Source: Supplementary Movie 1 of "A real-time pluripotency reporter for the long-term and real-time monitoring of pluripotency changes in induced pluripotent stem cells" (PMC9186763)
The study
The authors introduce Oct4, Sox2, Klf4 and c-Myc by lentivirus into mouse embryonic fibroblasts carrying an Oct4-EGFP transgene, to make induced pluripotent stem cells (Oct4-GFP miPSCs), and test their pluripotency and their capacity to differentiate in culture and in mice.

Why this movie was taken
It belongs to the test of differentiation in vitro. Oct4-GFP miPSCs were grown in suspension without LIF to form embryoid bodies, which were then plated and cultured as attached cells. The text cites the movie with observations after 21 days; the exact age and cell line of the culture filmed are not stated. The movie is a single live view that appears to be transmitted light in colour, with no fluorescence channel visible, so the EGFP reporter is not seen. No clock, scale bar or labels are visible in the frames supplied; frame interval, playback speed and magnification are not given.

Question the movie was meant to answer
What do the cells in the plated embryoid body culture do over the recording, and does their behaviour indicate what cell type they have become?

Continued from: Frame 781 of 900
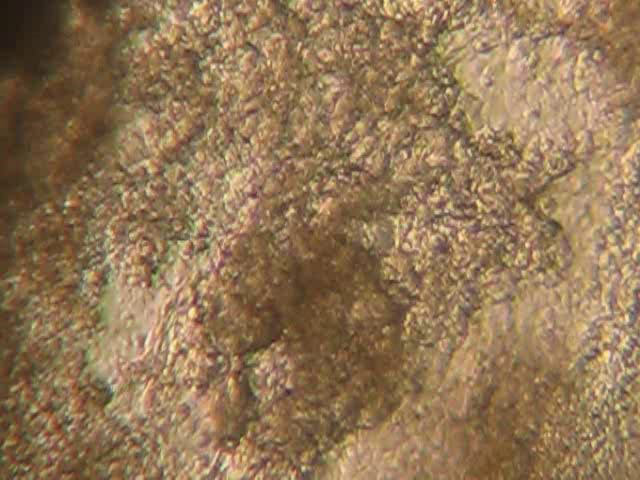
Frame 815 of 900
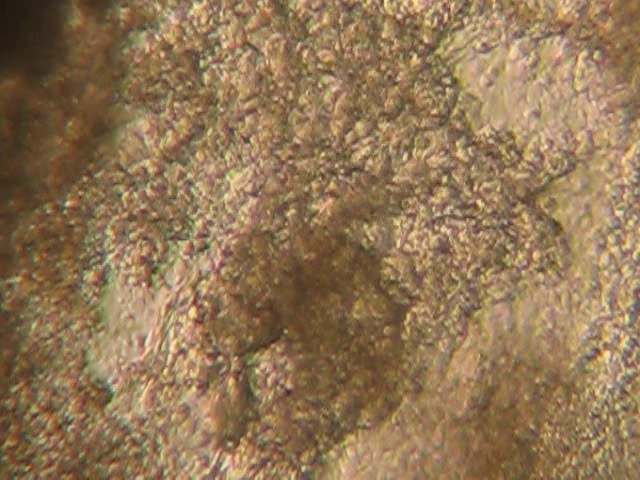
The heaped sheet begins its sixteenth beat at frame 815, after resting through 813. By 815 it has slid about two-thirds of its full distance toward the lobed margin, so the dark arc breaks into short pieces and the slanted cells are redrawn as rounder, curled outlines. The mound has just started to move and the flank cells are still in their resting place, which matches the start of every earlier beat: the sheet leads and the others follow within one or two frames. The early stillness of the cleft and flank is therefore a matter of timing.

The onset comes about 52 frames after the fifteenth, the longest interval apart from the pause but still within the ordinary 48–52 range. The pacemaker's rate thus wanders by only a few percent from beat to beat.

This abrupt start after a long rest fits a pacemaker reaching threshold and exciting coupled cardiomyocytes almost together, probably through gap junctions. The short delay to the mound and flank could be conduction or mechanical pull. Return to the slanted pattern within about 12 frames would match earlier beats.

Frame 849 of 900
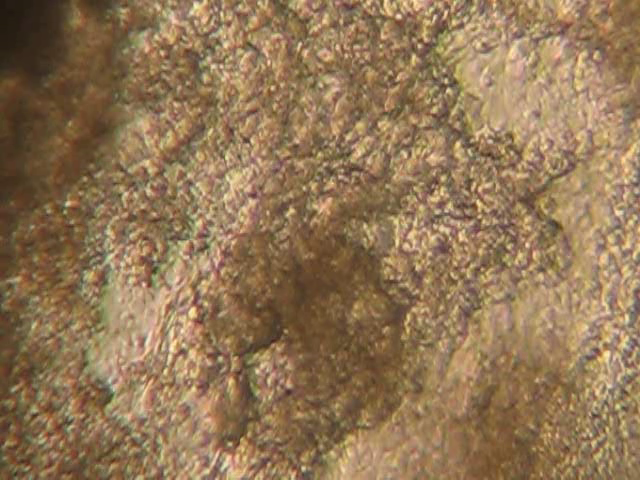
The heaped sheet completes its sixteenth beat and relaxes. Displacement is greatest at 817–819, when the slanted cells lose their common alignment, the mound has shifted and the flank cells have slid along it. At 821 the sheet is already almost halfway back while the flank is still far displaced; by 827 about a tenth of the movement remains in each, and the resting arrangement then holds through 849.

Recovery within about 12 frames of onset meets the recoil test. It suits a short calcium-driven twitch in coupled cardiomyocytes, followed by elastic return of stretched neighbours, although calcium and sarcomeres remain unseen. The flank starts about two frames after the sheet and returns correspondingly late, so its twitch is delayed rather than much prolonged. That would fit either later excitation or passive dragging through the mound.

The patch at the dark edge pulls near 827, about 48 frames after its last pull and again roughly ten frames behind the sheet. Its interval now nearly equals the sheet's. With only a few such cycles, chance agreement and weak coupling cannot be told apart. The sheet's next beat should begin near 864.

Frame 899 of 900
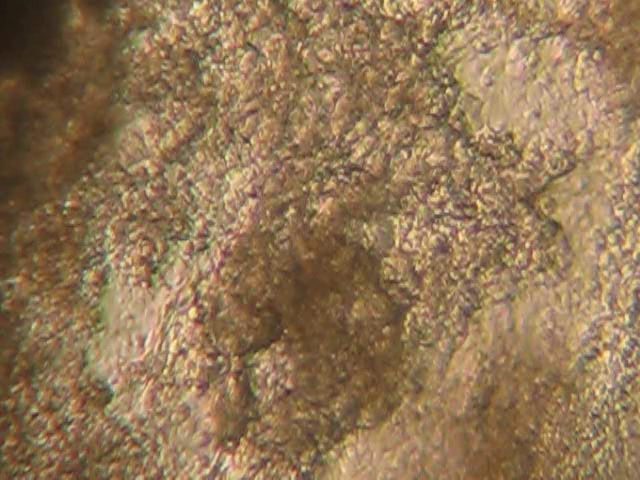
The heaped sheet beats a last time, on schedule, and relaxes before the recording ends. It rests through 863, is about two-thirds displaced at 865 with the dark arc broken and the slanted cells curled, and is fullest at 867. The mound and flank follow as before. By 875 about a tenth of the sheet's movement remains, by 881 the resting arrangement is restored, and it holds through 899.

The sheet has now beaten 17 times at intervals of about 48–52 frames, apart from one pause of 87. After each beat the cells return to nearly the same places, which suggests elastic recoil rather than migration or lasting remodelling. Together this favours electrically coupled cardiomyocytes paced by a stable local site, and so mesodermal differentiation of the iPSCs.

The patch at the dark edge pulls near 875, once more about 48 frames after the last, giving 20 complete pulls in the recording. Over most of the movie it ran faster than the sheet, so the culture contains at least two contracting sources that are not firmly coupled. Calcium imaging or sarcomere staining would be needed to confirm the fate and to map both patches.

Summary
The iPSC-derived tissue contains at least two contracting sources. The main one, in the heaped sheet between the mound and the smooth area, beats 17 times, near frames 34, 84, 132, 184, 234, 321, 371, 422, 471, 520, 569, 618, 668, 717, 765, 817 and 867. Intervals are about 48–52 frames, except one pause of about 87. The sheet stays beyond half its maximum displacement for 6–7 frames, and its movement varies in size by only a few percent. The slanted cells and dark arc slide toward the lobed margin; the mound follows about one frame later and shifts half as far; the flank cells follow after nearly two frames and travel furthest. The resting pattern returns without net migration.

A second, weaker pull draws tissue toward the thick dark mass at the edge. It peaks 20 times, from frame 47 to 875, at intervals of 40–48 frames, and drifts in and out of phase with the sheet. Probably each source has its own pacemaker: cells depolarise until they fire, gap junctions recruit neighbours, calcium drives shortening, and stretched tissue recoils. None of these molecules is seen.

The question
The cells contract and relax rhythmically, which points to cardiomyocytes and so to mesodermal differentiation. The movie answers the behavioural part clearly and the identity part only partly. Neighbouring parts move in different directions and in a fixed order while the smooth area hardly moves, so neither a moving dish nor compression explains the beats; refresh of the compressed image recurs every six frames or so, not every fifty.

The time scale is not given. If the file ran in real time at 30 frames per second, an assumption, the sheet would beat about 36 times a minute, near the 43 reported for purified mouse embryonic stem cell-derived cardiomyocytes (PMC4575154). Without sarcomeres or markers, other spontaneously contracting muscle is not strictly excluded. Loss of Oct4 expression cannot be judged, and one view says nothing about efficiency.

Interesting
The edge patch pulls near 255 and 301, at its usual spacing, while the sheet misses its beat near 280. The pause is therefore probably real and local; a break in the recording would have disturbed both rhythms. At 87 frames it is shorter than two cycles, so simple block of one beat is unlikely, and a delayed or reset pacemaker is a better guess. Other murine cardiomyocyte cultures show occasional long pauses and shifting sites of origin (PMC9541716). Here the order of movement is the same before and after, which argues for one persistent site. I am confident of the pause but not its cause; voltage imaging would decide.

The two rhythms are not locked over most of the movie, so electrical coupling between the patches is weak or absent. The last three edge intervals lengthen to about 48 frames, close to the sheet's, with the pull following the sheet's beat by roughly 8–14 frames. This could be weak coupling, slowing of the edge patch or chance. A longer recording, and blocking gap junctions, would test it.

The delay from sheet to mound to flank recurs in all 17 beats. Either excitation reaches the flank last, or the sheet drags the mound and then the flank. The mound seems carried largely as a block, which favours some passive pulling. Calcium mapping with troponin staining would separate active from pulled cells.

